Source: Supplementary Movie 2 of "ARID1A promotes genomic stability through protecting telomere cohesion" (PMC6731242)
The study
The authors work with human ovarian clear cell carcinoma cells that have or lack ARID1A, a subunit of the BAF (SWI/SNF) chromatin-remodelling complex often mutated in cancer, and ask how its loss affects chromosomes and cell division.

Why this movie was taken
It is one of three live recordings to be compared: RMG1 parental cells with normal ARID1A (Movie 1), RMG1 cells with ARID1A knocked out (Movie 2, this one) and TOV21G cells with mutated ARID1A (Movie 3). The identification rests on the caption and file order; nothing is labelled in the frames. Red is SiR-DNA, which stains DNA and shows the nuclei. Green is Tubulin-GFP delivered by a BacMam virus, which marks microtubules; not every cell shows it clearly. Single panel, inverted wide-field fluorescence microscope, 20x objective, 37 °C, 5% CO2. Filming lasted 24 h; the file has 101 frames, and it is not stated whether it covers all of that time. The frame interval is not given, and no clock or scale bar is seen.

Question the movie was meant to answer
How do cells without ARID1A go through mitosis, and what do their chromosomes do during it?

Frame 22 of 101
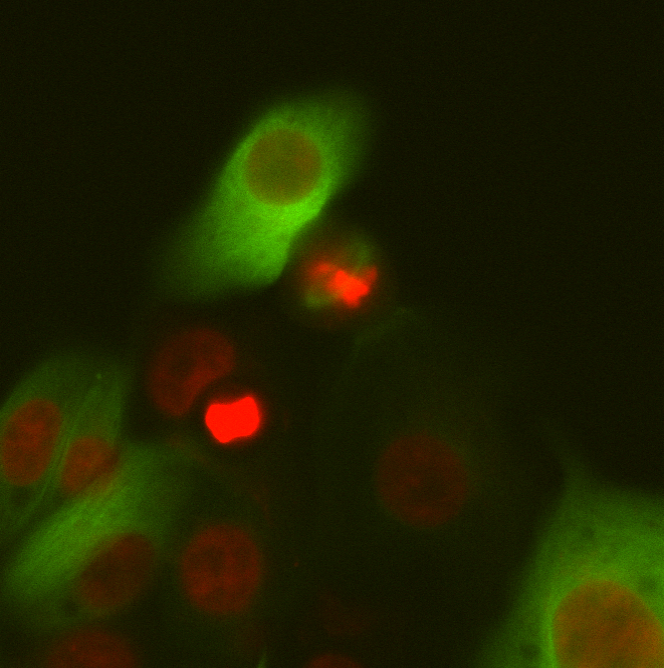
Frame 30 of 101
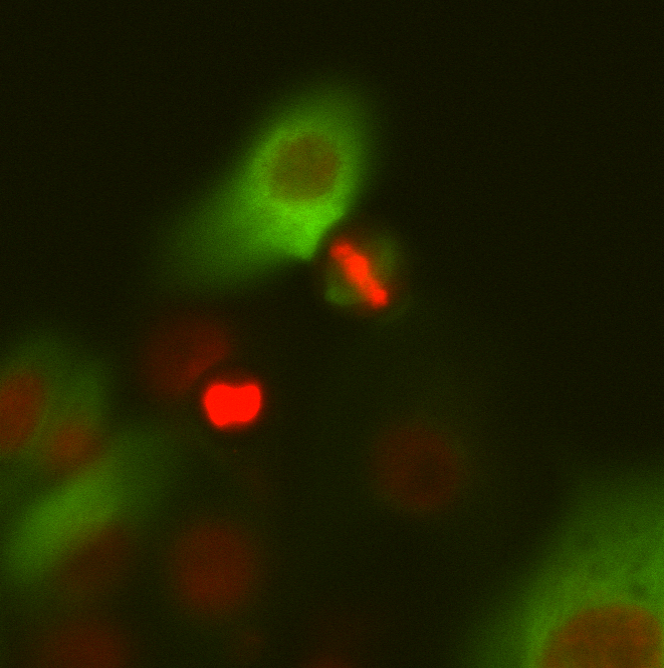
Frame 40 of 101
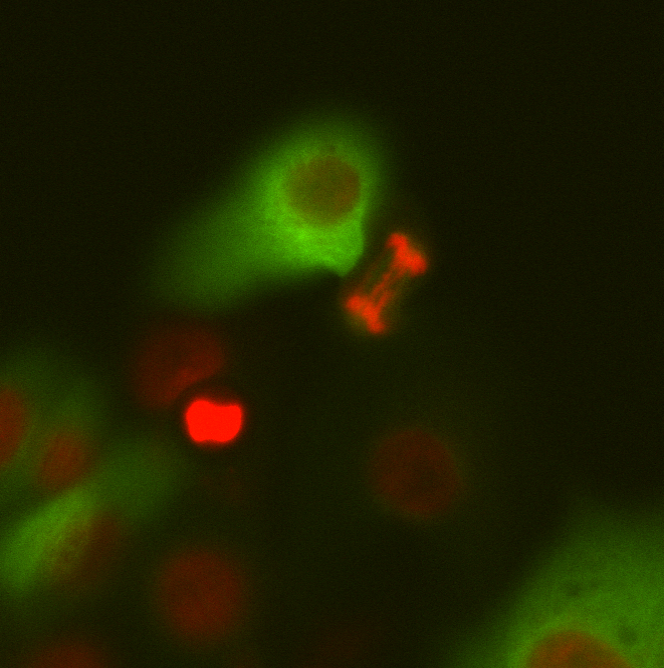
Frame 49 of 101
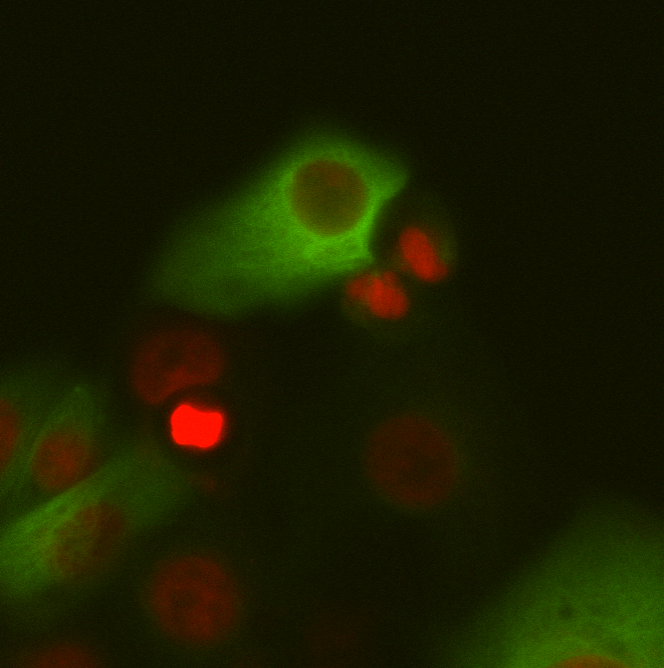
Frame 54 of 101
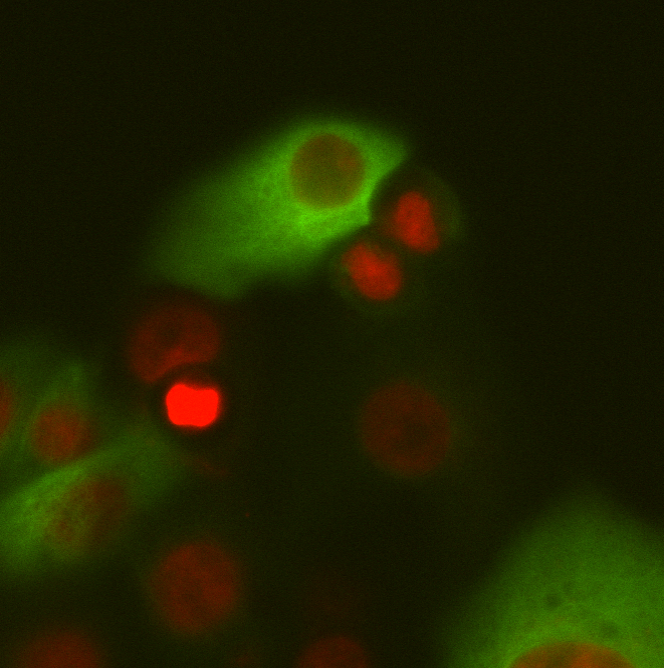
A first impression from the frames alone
Several separate DNA threads join the sister sets from the start of anaphase. Seen: by frames 37-38 SiR-DNA spans the gap. At frame 40 at least two roughly parallel, partly beaded threads run nearly the full distance between the sets, with darker space between them, and at 41 they are drawn into one waist. Inference: several threads at different places across the plate suggest several chromosomes whose sisters remain joined, perhaps toward the arm ends, rather than one lagging chromosome. Known: unresolved intertwining, residual cohesion and fused telomeres can each do this, and BAF assists topoisomerase IIα. If the threads end in telomere signals, ARID1A loss would probably act on chromosome ends; if they are centromeric, on untangling. SiR-DNA under light is a strong rival explanation, and this is a single division.

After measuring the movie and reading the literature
Several DNA threads tie separating chromosome sets together
In one dividing cancer cell thought to lack ARID1A, two or three DNA threads stretch between the separating chromosome sets for a few minutes; the paper already shows this moment as a chromosome defect, and the movie cannot tell gene loss from harm by the dye and light.

The cause of these threads is untested and cannot be tested from this movie: there are no telomere, centromere or PICH markers, no cells without SiR-DNA, and one knockout division.

What is seen is real. When a cell divides, the two chromosome sets should come fully apart. In frame 40, the sharpest anaphase frame, profiles across the gap find a strong strand and a faint one about 16 px away at 7 of 7 positions, and a third at 4 of 7. They are not spindle leaking into the red channel (correlation with green -0.26). The gap stays bright through frame 41 and drops by frame 42. "From the start of anaphase" is not shown, because frame 36 is out of focus.

How special is it? No other anaphase (0 of 5, in 4 usable movies) has such bright full-length threads. But the same test finds two fainter gap strands in the TOV21G cell, for one or two frames, and in one of two parental cells, in the movie's last frame. That parental cell counts against tying multiple threads to ARID1A loss, although it is at an earlier stage. The other parental cell is clean at all three separations measured. The wild-type STAG1 rescue also has gap signal.

The sets part to about 64 px, draw in to 56-60 px, then separate again to 76-84 px. One parental cell reaches 95 px directly. Since the approach follows the loss of visible threads, it is weak evidence for a tether.

The paper already reports this. Fig. 3l prints this cell, by eye at frame 40, with an arrow, and Fig. 3d shows a two-stranded bridge in a fixed knockout cell. Fixed-cell counts in RMG1 and OVCA429, with rescue, support a link between ARID1A loss and bridges that does not rest on SiR-DNA. HCT116 cells show the same with less chromatin-bound TOP2A.

The dye is the main rival. SiR-DNA imaged with far-red light every 2 min gave severe bridges in 48-66% of RPE-1 and U2OS cells. The interval here is about 2 min by inference from Fig. 3l, with dose and light not stated in the passages read. I put dye and light, as cause or contributor, at about 50%, ARID1A loss alone at 35%, and an ordinary bridge or trailing arms at 15%. The first reader's caution about SiR-DNA was sound. The result is a published bridge with an unexcluded confound; only the strand count and timing in one cell are added.

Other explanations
(1) ARID1A loss without help from the dye, about 35%. For: fixed knockout RMG1 have about 13-16% bridges against 1-2% in parental; OVCA429 about 15% against under 1%; STAG1 or ARID1A re-expression lowers them (Figs 3b, 5i, Supp. 3a; Supp. 2p by legend and text). Against: one selected cell; gap strands in a parental cell too. Telomere origin: TRF1 dots lie on a bridge in Fig. 3d, but dots are scattered over the field. TOP2A origin: PMC5159945. Untested in this cell. (2) Ordinary bridge or trailing arms, about 15%. For: strands in the parental cell and TOV21G soon after splitting. Against: here the gap stays at 0.70-0.75 of set brightness at 62-64 px, whereas TOV21G is 0.42 at 62 px. (3) Tubulin leaking into red, under 1%: rejected by a check. (4) Defocus or compression, about 1%: rejected, strands are clearest in the sharpest frame. (5) A single lagging chromosome: rejected at frame 40 by two strands about 16 px apart in 7 of 7 profiles.

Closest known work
Nearest: PMC6731242 (source, opened), same cell and frame with an arrow. Left as new: only the strand count, about 6-8 min of gap signal and the separation trace in one cell. PMC10509460 (opened): severe, mainly non-centromeric SiR-DNA plus light bridges at 2-min intervals with impaired spindle elongation; other cell lines, known dose, spinning disk, no ARID1A comparison. PMC5159945 (opened): ARID1A-null HCT116 have less chromatin-bound TOP2A and more anaphase bridges; fixed cells. PMC7276528 and PMC7464157: search abstracts only.

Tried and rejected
Tubulin bleed-through and focus artefact rejected. Repeated frames: not apparent in main frames 33-48; Movies 5 and 6 repeat each image 10 times. My first claim that other movies lack several threads was too strong: weaker pairs exist in TOV21G and one parental cell. My first reading of the stalled separation as a tether is weakened: the daughters separate again later. The automatic gap ratio fails in some control frames (Movie 1 frame 47, Movie 3 frame 24). Dye load: inconclusive; dim interphase nuclei are about 50-60 in both movies, the parental mitotic sets read lower than the knockout's (65-112 against 123-161), and display scaling is unknown. The previous phrase about ARID1A status of RPE-1 and U2OS is withdrawn; I did not check it. Breakage and retraction of the threads after frame 41 cannot be told apart.

